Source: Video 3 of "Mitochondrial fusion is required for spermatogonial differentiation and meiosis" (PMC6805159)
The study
The authors delete the mitochondrial fusion genes Mfn1, Mfn2 or both in the mouse male germline using Stra8-Cre, and examine the stages of spermatogenesis and the sperm.

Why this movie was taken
It is one of three sperm motility movies (control, S8::Mfn1, S8::Mfn2); this one is S8::Mfn2, from an adult mouse at postnatal day 56 (P56). Sperm were released from minced epididymides into PBS at 37°C for 20 min, then imaged fresh in a glass-bottom dish on a confocal microscope. Germ cells carry mito-Dendra2, a fluorescent protein in the mitochondrial matrix that is switched on by Cre. The caption does not name the green signal, but it is most likely mito-Dendra2; the paper describes a rod-like signal in the sperm midpiece. Heads and tails have no stated label. Single panel, no printed clock or scale bar. The methods state one frame per second for 10 s; the file repeats images, with about 10 distinct ones.

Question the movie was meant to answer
Do sperm from S8::Mfn2 mice move, and if so, how many and in what way?

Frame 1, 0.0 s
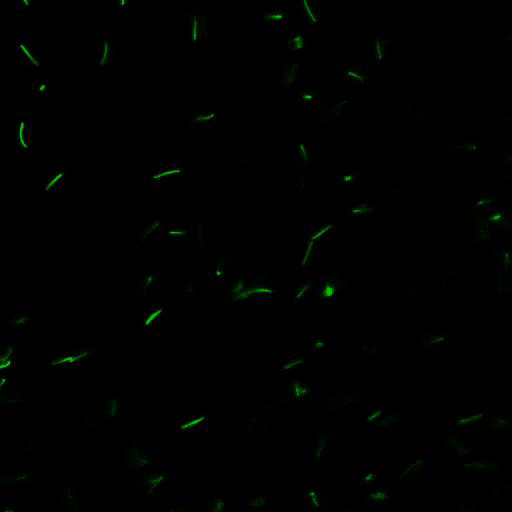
These are epididymal sperm from S8::Mfn2 mice, seen only through their midpieces, where mitochondria wrap helically around the base of the flagellum. The signal, most likely matrix mito-Dendra2, fills dozens of separate rods, many straight or gently curved, so these cells have assembled elongated mitochondrial sheaths. Heads and the rest of the tails are unseen. In mouse sperm generally, axonemal dyneins slide microtubules to bend the flagellum, using ATP from midpiece respiration and from glycolysis farther along the tail. MFN2 sits in the outer mitochondrial membrane and drives fusion. Stra8-Cre deletes it early in spermatogenesis, so the test is whether sperm that mature after that loss can still beat and swim. The reporter records Cre exposure, not loss of MFN2 in each cell.

Rods lie in many orientations, without obvious shared alignment. Some signals are compact, probably midpieces seen nearly end-on, though a shortened or disorganised sheath is possible; faint ones probably lie out of focus. A few look fanned or doubled, which could reflect a midpiece swinging during the scan or overlapping sperm. Curvature alone does not show beating, so motility cannot be judged yet; displacement or swinging of individual rods in later frames will decide it.

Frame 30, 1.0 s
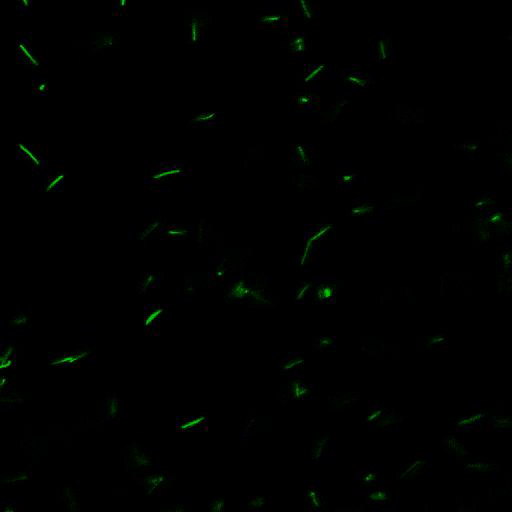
A minority of the S8::Mfn2 sperm are moving, while most midpieces hold their position and angle. Near one edge, a bowed midpiece is replaced by a straighter one at a new angle, less than a midpiece length away. If this is the same cell, it has turned and unbent. Its immediate neighbour barely shifts, which argues against bulk flow and for dynein-driven bending of its own flagellum. Elsewhere one midpiece fades almost completely, another appears sharply where none was in focus, and an arched one in the central cluster dims and changes shape, probably as sperm swim or swing through the optical section.

So at least some sperm in this population can move. The still majority may be immotile, quiescent in PBS or stuck to glass. Several fanned or doubled midpieces keep nearly the same form, which favours overlap or fixed shape over swinging. One image per second cannot resolve beat frequency.

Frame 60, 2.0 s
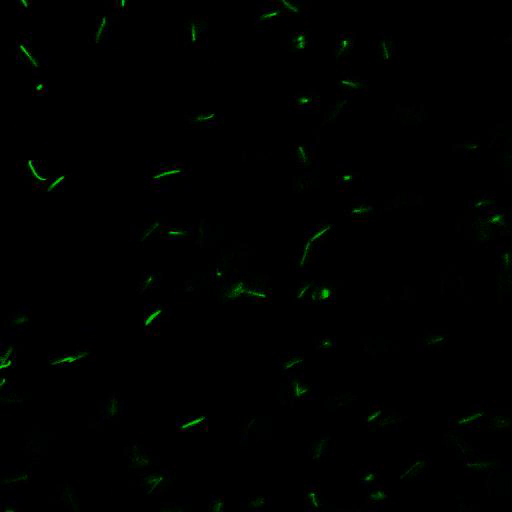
The same few S8::Mfn2 sperm keep bending and turning, while most do not beat detectably. The cell near the edge that had probably unbent now has a hooked midpiece, curved mainly at the end nearest its neighbour, and has moved about 0.6 of a midpiece length in the same direction as in the second before, roughly 13 µm for a mouse midpiece of about 22 µm (PMC12218091). The neighbour barely shifts. Renewed bending with a kept heading strengthens the case for active flagellar propulsion, probably dynein sliding on alternating sides of the axoneme, though one image per second cannot show the beat itself.

Other sperm change too. At the top edge one midpiece rotates as it shifts. The straight one below it disappears, and a compact signal appears about 1.4 lengths farther along its long axis, possibly the same sperm swimming near 30 µm/s and pitching steeply through the optical section. A nearby midpiece that had faded returns to focus.

Most remaining midpieces keep the same angle and shape. Beating cells sampled each second should rarely all repeat the same posture, so most are probably immotile, at least at the midpiece, though glass adhesion remains possible.

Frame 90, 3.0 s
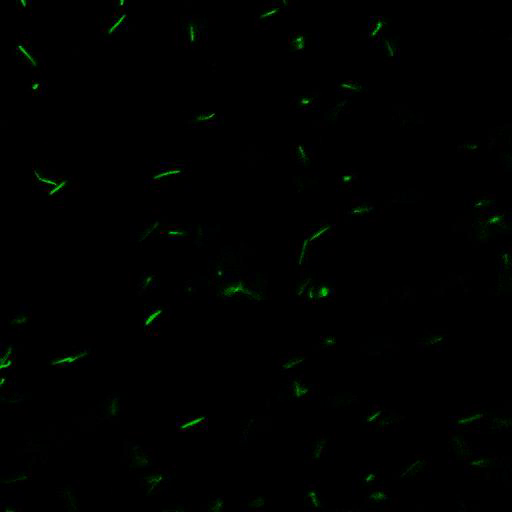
The active S8::Mfn2 sperm keep bending and advancing. The hooked cell has moved on by nearly half a midpiece length, about 10 µm, and now has a sharp kink toward the end away from its neighbour, with a straight arm reaching that neighbour. The bend may have travelled along the flagellum, as dynein-driven bends do, or the kink may come from the cell moving during the scan. The neighbour shifts slightly for the first time, perhaps nudged by contact; nearby sperm do not shift with it, which again argues against bulk flow.

A midpiece near the top edge moves about half its length and sharpens, while another is almost gone from the field. The compact signal there vanishes as a rod appears about 1.2 midpiece lengths away. This continues the line on which a straight rod had given way to the compact signal, so one sperm swimming at roughly 27 µm/s is now the likeliest reading. Even that is slower than the 50 µm/s path speed used elsewhere as a cut-off for progressive mouse sperm (PMC7136151), although sampling once a second straightens the path and faster cells could escape matching.

Most other midpieces keep their posture for another second, strengthening the case that they are not beating.

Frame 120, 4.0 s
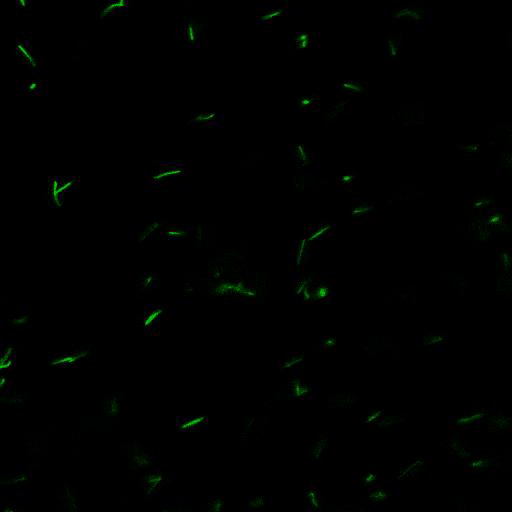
The travelling S8::Mfn2 sperm keeps bending and turning as it advances by a little over half a midpiece length, about 12 µm. Its sharp kink has relaxed into a gentle curve, and its midpiece has swung steeply to lie across one end of its neighbour. The kink was therefore reversible or a product of motion during the scan, not a fixed break in the sheath, as expected if dyneins bend and re-bend the flagellum. The neighbour shifts by a fraction of a midpiece length, staying straight at nearly the same angle, so it was probably pushed or dragged. If so, it is not firmly stuck to the glass, and adhesion alone would not explain its stillness.

At the top edge, a straight midpiece appears to have advanced about half its length and bowed. The fast swimmer's sharp midpiece is gone, and a blurred arch lies about 1.1 lengths farther on its line, roughly 25 µm. A third consecutive step of this size makes a single sperm, now bending and partly out of focus, more likely than chance matches. Small changes in the central cluster may be beating or jostling. Most other midpieces hold their posture.

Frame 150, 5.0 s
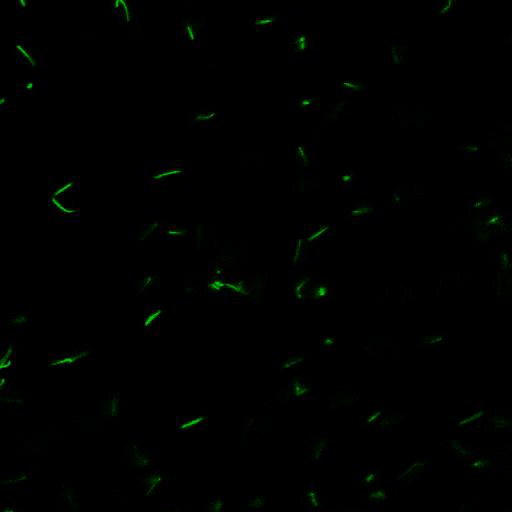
The travelling S8::Mfn2 sperm turns again, by roughly 50°, and slides off its neighbour, so that the two midpieces now nearly meet at one end. It advances by about half a midpiece length, and its midpiece stays bowed toward the same side rather than reversing. Bending biased to one side would turn a cell instead of propelling it straight, but a symmetric beat sampled once per second could look the same. The neighbour barely moves this time, so the active cell does not carry it along consistently; whether it is lightly anchored remains open.

Another sperm proves to be the fastest matched swimmer in the field. The blurred arch is gone, and a sharp, bent midpiece lies about 1.3 lengths ahead at the top edge. From 1 s to now its four steps are nearly equal and almost in line, about five midpiece lengths in all, roughly 27 µm/s, so at least one of these sperm swims progressively.

Elsewhere at that edge, the bowed midpiece is now folded into a tight arch, probably a strong flagellar bend, although overlap with a signal already at the border or motion during the scan could contribute. The central cluster also rearranges. Most other sperm keep their posture, so activity remains confined to a minority.

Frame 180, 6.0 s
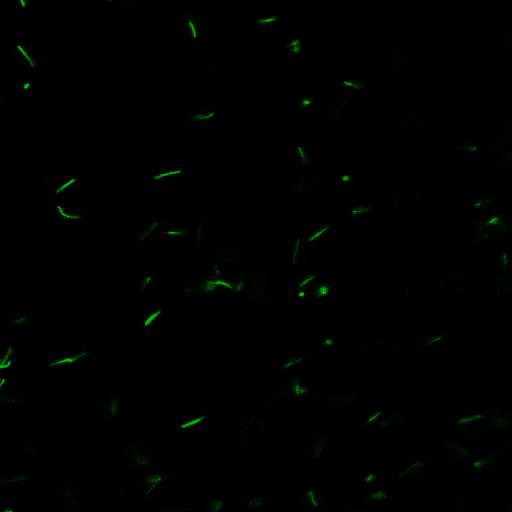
The travelling S8::Mfn2 sperm keeps flexing but makes one of its shortest advances. Its midpiece draws away from its neighbour by about a quarter of its length, roughly 6 µm, and the bend tightens toward the end nearest that neighbour. It bows the same way as a second ago, so this adds to the hint of a one-sided beat, though aliasing still allows a symmetric one. The neighbour slides slightly along its own axis, staying straight, so it is not rigidly fixed to the glass.

Both active sperm at the top edge have left the view. The fast swimmer had reached the border and was heading outward, so it most likely swam out; the tightly arched one swam out or tilted out of focus. In the central cluster an arched midpiece sharpens. In the neighbouring group a hooked signal resolves into a straight rod and a compact spot, perhaps two sperm. Most others still hold their posture.

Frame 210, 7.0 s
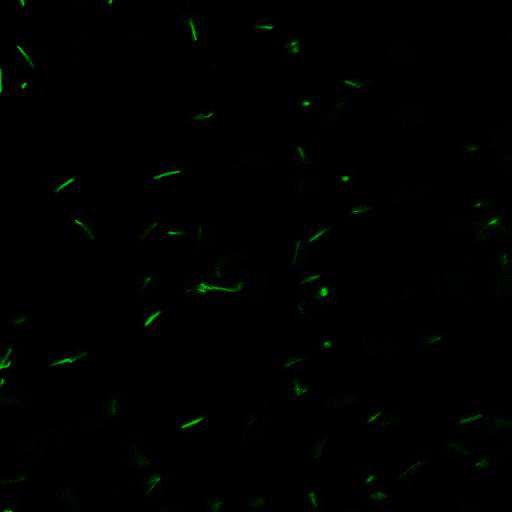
The travelling S8::Mfn2 sperm again makes clear headway, moving about three-quarters of a midpiece length away from its neighbour, roughly 16 µm in a second, after a shorter step just before. Its tight bend has opened, leaving a shallow curve that bows toward the opposite side. This weakens the hint of a one-sided beat: dyneins probably can bend this flagellum both ways, although the cell rolling over could also reverse the apparent curve. The far end of the midpiece dims, probably tilting out of focus, and the neighbour barely moves, so flow did not carry the active cell.

A bright midpiece appears at the field edge, a sperm entering or skirting the border. In the central cluster the arch is replaced by a flatter line longer than one midpiece, with a fanned end that has shifted away from where the cluster began, suggesting a moving sperm overlapping a second, still signal. In the neighbouring group the compact spot beside the rod has gone. Most others keep their posture.

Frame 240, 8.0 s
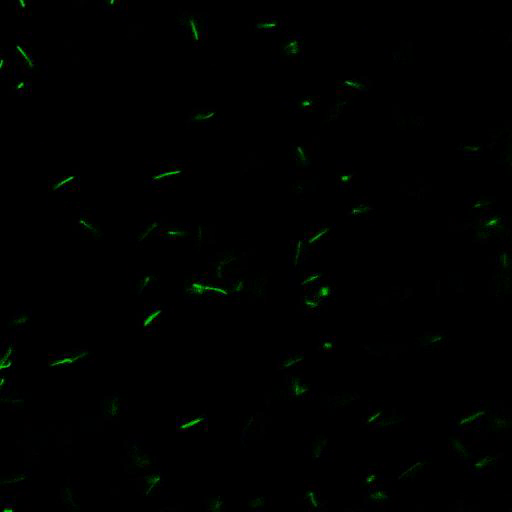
The travelling S8::Mfn2 sperm slows again: its midpiece shifts only about a quarter of its length, roughly 5 µm, flattens its angle slightly and loses most of its curve. It dims further, especially at the far end, so it is probably tilting or swimming out of the optical section, which would hide some of its movement. Its progress is therefore uneven from second to second, at least in this plane, and its neighbour again shifts only slightly.

In the central cluster, the overlong line separates into a gently curved midpiece and a small detached signal. The detached signal has kept its place while the midpiece, fanned end included, slid off it. This supports overlapping sperm over one elongated sheath, and it shows a sperm creeping by about a sixth of a midpiece length in this second. Only a short piece of the bright midpiece at the field edge remains, displaced along the border, so that cell probably skirted the edge. In the neighbouring group a midpiece sharpens beside a compact signal, perhaps by tilting into focus. Most others keep their posture, still consistent with a largely immotile population.

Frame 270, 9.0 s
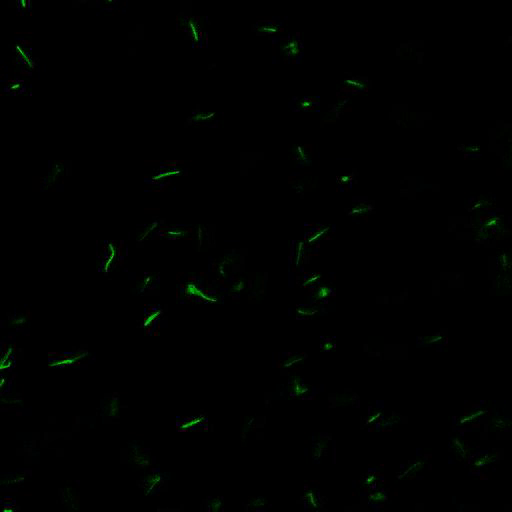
The travelling S8::Mfn2 sperm probably makes its largest move yet. Its faint midpiece is gone, and a sharp one lies about 1.2 lengths farther along the direction it was heading, roughly 27 µm in one second if this is the same cell. That midpiece is turned and strongly bent, so its flagellum still flexes as it travels. Its long-still neighbour almost disappears, leaving a faint blur slightly displaced from its old position. It has probably tilted or lifted out of focus, so it was not permanently stuck, and several seconds of stillness do not prove a cell immotile.

In the central cluster, one midpiece swings to a new angle and its curve reverses. Its broad end shifts too, by about a fifth of a midpiece length, continuing a slow slide away from the small signal it had overlapped. It is therefore a flexing sperm that creeps forward at about 5 µm/s, not one pivoting on a fixed point. In the neighbouring group, the short midpiece below the compact signal moves about a third of a length farther off, lies flatter and dims, probably leaving focus.

Most others hold their posture. Motility therefore persists in a minority, ranging from slow creeping to clear travel.

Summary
A sperm moves when axonemal dyneins slide microtubules and bend the flagellum, using ATP from midpiece mitochondria and from glycolysis in the tail. These S8::Mfn2 sperm are seen only through midpieces, probably by mito-Dendra2. Many midpieces are continuous rods, so elongated sheaths formed.

Most midpieces hold their posture from 0 to 9 s, while a minority move. One sperm bends and turns each second, passes its neighbour by 5 s and reverses its apparent curve by 7 s. If it is one cell throughout, it covers about five midpiece lengths along one heading, roughly 110 µm or 12 µm/s net (22 µm midpiece, PMC12218091). A second sperm crosses the upper field from 1 to 5 s in even, nearly straight steps, about 27 µm/s, and has left by 6 s. A third, in the central cluster, flexes and creeps at about 5 µm/s, sliding off a still signal it had overlapped. Another near the top edge shifts, arches tightly at 5 s and is gone by 6 s. Neighbouring cells do not share these movements, so bulk flow does not explain them.

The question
Yes, some S8::Mfn2 sperm move, but few. In any one second about 92% of roughly 45 trackable midpieces keep shape and place closely; over the movie about ten of some fifty-five signals clearly change. The travelling cell (0, 2, 5, 7, 9 s) and the straight swimmer (1–5 s) progress, while the central one creeps. In the study's control movie only about a third of midpieces keep shape and place from one second to the next, and in its S8::Mfn1 movie nearly all do. In these three fields S8::Mfn2 motility is therefore clearly lower than control and higher than S8::Mfn1. If preparation was the same, PBS or glass alone would not explain the difference.

Each genotype is one field, and fast sperm can escape matching. The two net speeds are below the 50 µm/s path speed used elsewhere to define progressive mouse sperm (PMC7136151), but one image per second underestimates path length and cannot give beat frequency. Whether MFN2 loss is the cause needs replicate mice. In other work, deleting Mfn1, Mfn2 or both after meiosis left fertility normal (PMC8707932), so any defect here probably arises at an earlier stage of germ-cell development.

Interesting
1. A compact signal near the upper-left rod glides steadily, about one midpiece length over 9 s (roughly 2 µm/s), while that rod shifts much less. It could be a steeply tilted sperm moving weakly along the glass, or a detached fragment drifting. Confidence: high for the movement, low for the cause. Test with head and tail labels and fast z-stacks.

2. Several forked, V-shaped or doubled midpieces keep their form throughout. They could be overlapping sperm, or hairpin bends or split sheaths from faulty midpiece assembly. One bent pair comes apart by 4 s, so it was two sperm, and the control movie also holds a lasting hooked midpiece and a crossed pair. Confidence: high that some persist, low that they are defects. Test by electron microscopy and by blind counts against controls.

3. Moving and still sperm have similarly bright, rod-shaped midpieces, so a gross mitochondrial sheath does not predict motility here. Still cells might lack ATP, have axonemal faults, fail to activate or be dead. Confidence: moderate. Test with membrane-potential and viability dyes, bicarbonate or energy substrates, and per-cell tracking.

